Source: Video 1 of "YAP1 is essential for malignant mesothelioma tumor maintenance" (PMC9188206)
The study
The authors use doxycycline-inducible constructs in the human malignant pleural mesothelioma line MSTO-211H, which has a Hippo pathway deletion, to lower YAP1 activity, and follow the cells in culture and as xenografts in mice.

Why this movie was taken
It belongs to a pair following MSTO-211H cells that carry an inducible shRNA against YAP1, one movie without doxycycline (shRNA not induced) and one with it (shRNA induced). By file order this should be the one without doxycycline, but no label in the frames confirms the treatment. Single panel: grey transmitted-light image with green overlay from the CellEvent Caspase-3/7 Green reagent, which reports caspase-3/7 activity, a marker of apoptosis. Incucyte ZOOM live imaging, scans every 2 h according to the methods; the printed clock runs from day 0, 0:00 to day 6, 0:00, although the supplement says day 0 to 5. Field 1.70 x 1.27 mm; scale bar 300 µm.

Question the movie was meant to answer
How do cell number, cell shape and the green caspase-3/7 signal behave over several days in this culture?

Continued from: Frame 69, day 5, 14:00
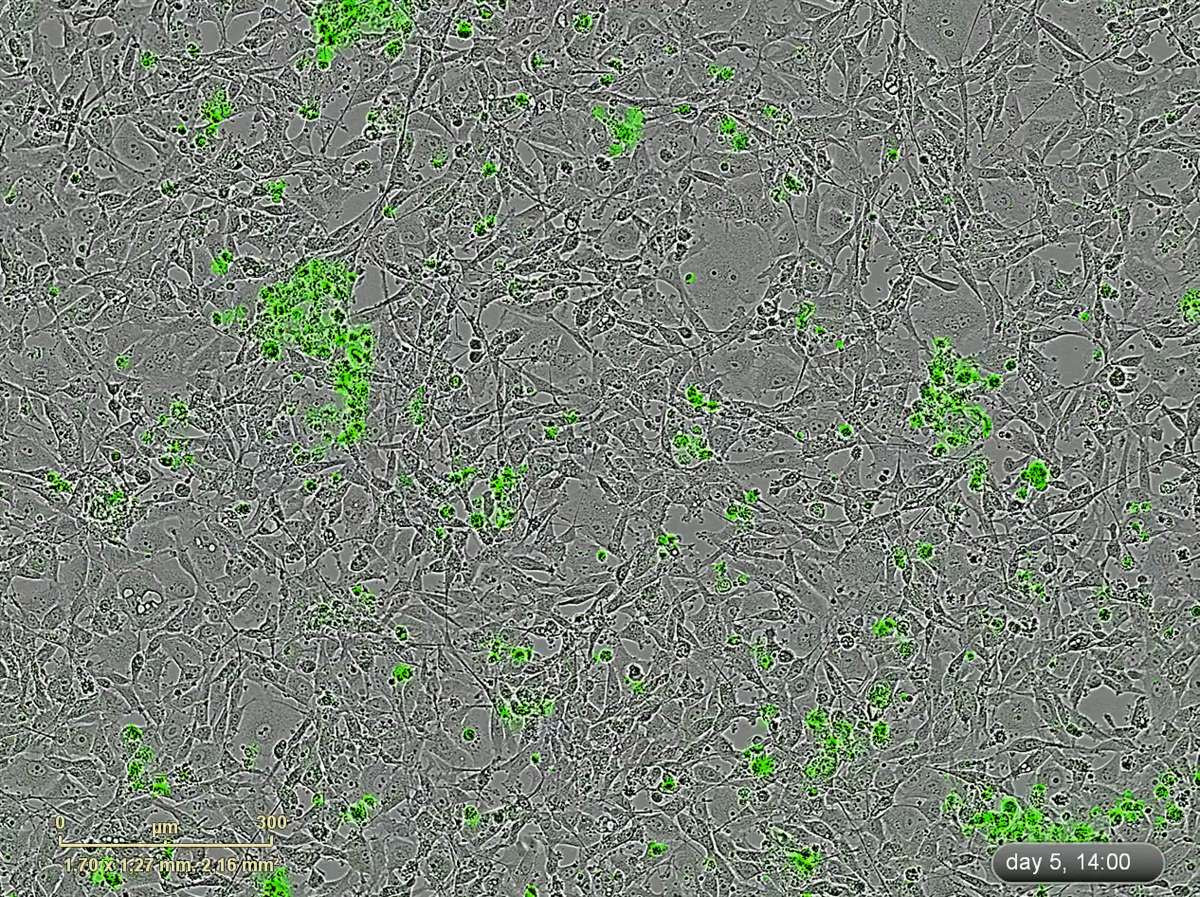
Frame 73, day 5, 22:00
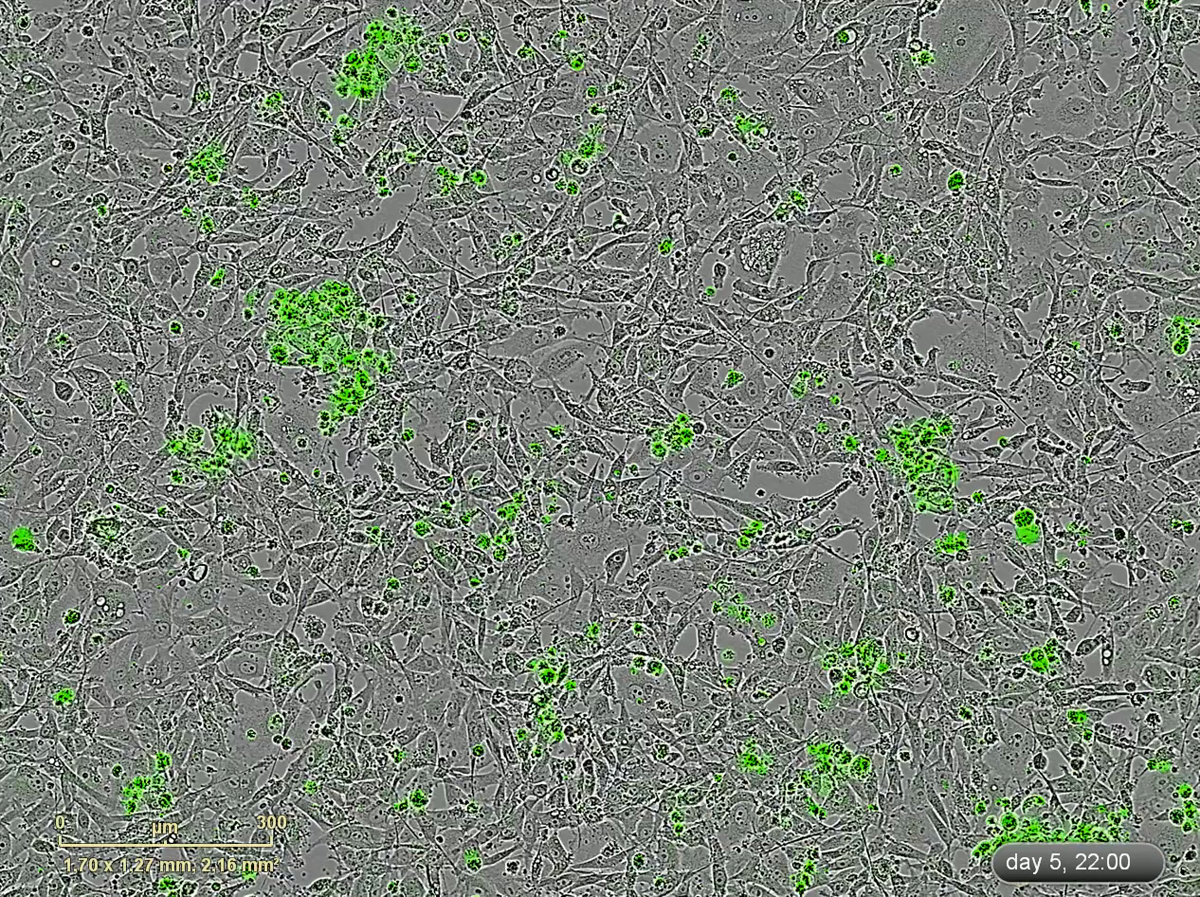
The giant central cell changes state: it vacuolates and retracts. At 16:00 it is still a broad, smooth sheet with two dark nucleolus-like spots, but a granular patch has appeared inside its upper part. By 18:00 vacuoles crowd beside those spots, by 20:00 they form a compact foam as the sheet pulls back and leaves bare substrate, and by 22:00 the foam is larger, with only part of the smooth sheet around it. The foam itself stays caspase-negative, so this is probably vacuole overload or another stress rather than classical apoptosis. A separate vacuolated cell lying on top is possible but less likely.

The layer is also losing cover locally, which supports a plateau. Beside the right-hand corpse heap, a small gap widens from about 16:00 into a bare strip roughly 150 µm long. Its bordering cells have ragged, retracted edges, so they probably pulled apart under contractile tension or lost a neighbour, and it is not closing within this interval.

Caspase-3/7-positive area stays high, near 3.6 to 3.7% in most scans, and its bodies regroup quickly: scattered ones in the lower right converge by 20:00 into a compact clump, and the heap above them contracts. Most attached cells remain negative. The round corpse at right has an offset glow at 18:00 and 22:00 but not at 20:00, again favouring swaying over leakage.

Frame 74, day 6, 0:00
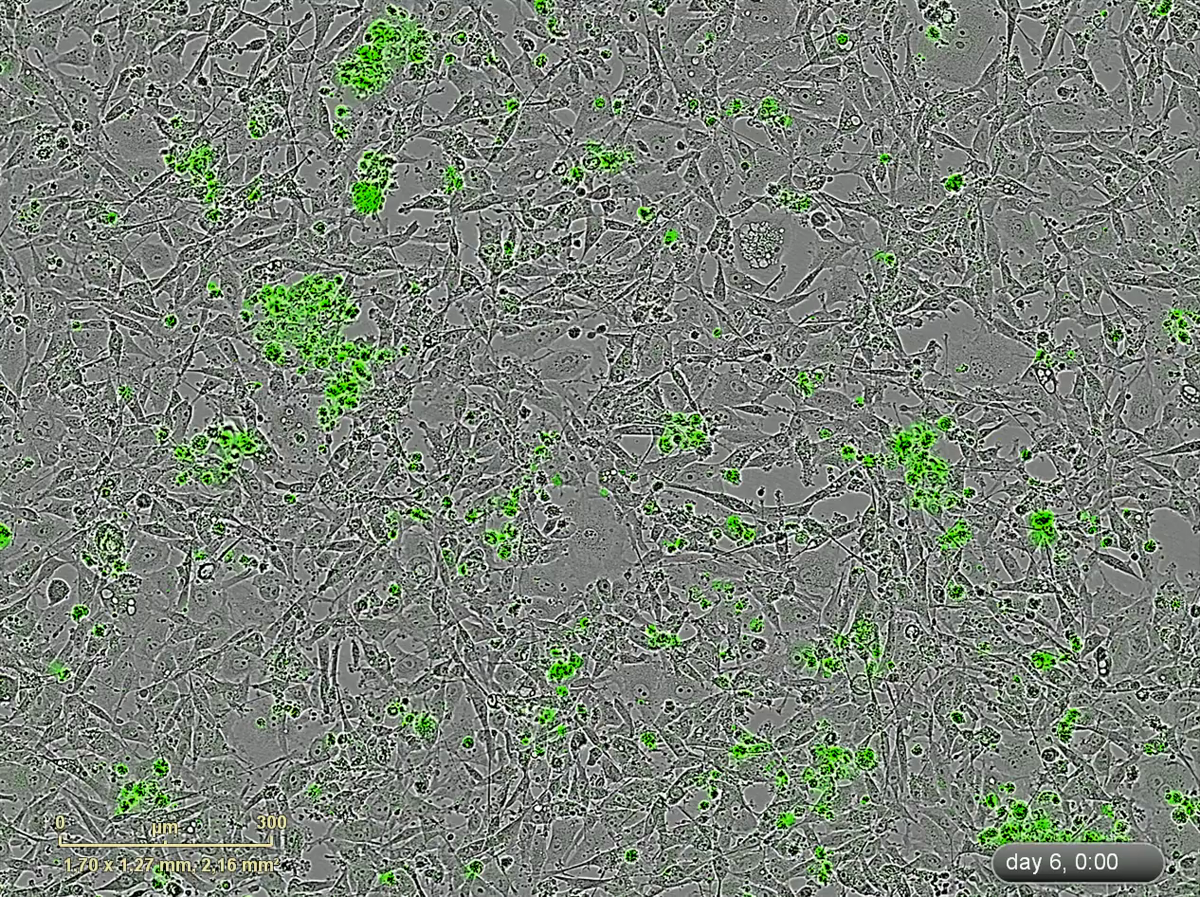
The mesothelioma culture ends as a dense, still-motile layer in which local loss and scattered death continue without collapse. A compact, strongly caspase-3/7-positive clump appears in one scan beside the upper-left gap. Settling or gathering of dead cells fits this better than local activation alone, since nearby loose positive bodies are also rearranged. The large heap below contracts along its right side, exposing substrate, while its lower part stays in place.

The vacuolated cell at upper centre, probably the former giant flat cell, tightens into a rounded body packed with clear vacuoles, about 60 µm across, still set in the remains of its smooth sheet. It carries no detectable reporter signal, so executioner caspases have not been engaged at a visible level. It may be close to detachment, as the earlier vacuolated cell was before it disappeared. The bare strip beside the right-hand heap stays open, supporting a plateau, yet other broad flat cells, including one near the centre, remain spread.

Over six days, attachment and probable proliferation outpaced death, then slowed as the layer filled, while positive material climbed to about 3.8% of the field. That fits sustained survival signalling with rising turnover in a crowded culture, but this movie alone cannot assign it to YAP1.

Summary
MSTO-211H mesothelioma cells must rebuild adhesions to survive and proliferate, and cells that fail can activate caspase-3/7. At day 0, 0:00 nearly all were round and few were positive. Signal rose about fourfold in the first 6 h, mainly in loose clumps, then levelled off while other cells elongated; by 20 h many were spindles or polygons. From day 2 the adherent cells formed a network, and by day 4, 8:00 a nearly confluent layer, probably through division plus migration. A giant flat cell was lost between day 3, 18:00 and 20:00, and the layer closed the gap by about day 4, 2:00. Corpse heaps repeatedly split and merged, probably through traction from living cells plus passive drift. From about day 5 cover stopped growing, small gaps reopened and caspase-positive material rose again; on day 5 a second giant cell filled with vacuoles and retracted. These cells carry LATS1/2 lesions with reduced YAP phosphorylation and raised YAP-TEAD reporter activity (PMC5661117), so YAP should be active here, but YAP1 location and activity were not visible.

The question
The movie answers the descriptive question well for cover and shape, less well for death rate. Textured cell cover rises from about 28% at 20 h to about 58% at day 2, 8:00 and about 98% at day 4, 8:00, then levels off. Cells go from round to spindle, polygonal and occasionally giant flat forms. Caspase-3/7-positive area goes from 0.4% to 1.6% in 6 h, reaches about 2.8% on day 2, stays near 2.3 to 2.7% on days 3 and 4, and ends at about 3.8%. Relative to cover it therefore falls until about day 4 and then rises, while most attached cells stay negative. Cells were not counted, and retained dye and moving corpses prevent signal from measuring the death rate. The supplement lists Video 1 as the culture without doxycycline and Video 2 as the one with it. In the companion, by the same measure, cover peaks near half the field around day 2 and shrinks to about a third by day 6, with large positive mats and roughly two to three times the positive area at most thresholds; attachment at day 0 looks similar. That contrast fits a need for YAP1 in spreading, growth and survival, but it rests on one field each, without a control hairpin plus doxycycline or a YAP1 readout.

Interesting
1. Vacuolated cells stay attached for days with little reporter signal; one rounded and broke up on day 4 between 10:00 and 12:00, still negative as it rounded, with positive bodies nearby only afterwards. This could mean macropinocytosis, engulfment or non-apoptotic death; extreme vacuolation with non-apoptotic death, methuosis, is known when macropinocytosis is disturbed (PMC4329815). I am fairly sure of the vacuoles, unsure of the fate. Test with fluid-phase dextran, lysosome and membrane-integrity dyes, and a pan-caspase inhibitor.

2. Giant flat cells can end in two ways. One detached within a single scan, after which a foamy body at the wound rim turned caspase-positive; the other vacuolated and retracted over about 8 h without signal. Two nuclei seem present in the first, so failed cytokinesis, polyploidy or senescence are possible. Size and the second cell's vacuolation are well supported; ploidy is a guess. Test with a nuclear label, DNA content, a senescence assay and tracking through mitosis.

3. Corpse heaps split, merge and shift separately from attached neighbours. Living cells may drag, cluster or engulf the dead; drift surely contributes at times, as when a heap slid nearly 300 µm in one hour. Relative movement is well supported, traction moderately. Test with differently labelled live and dead cells, inert beads, myosin inhibition and faster confocal imaging.

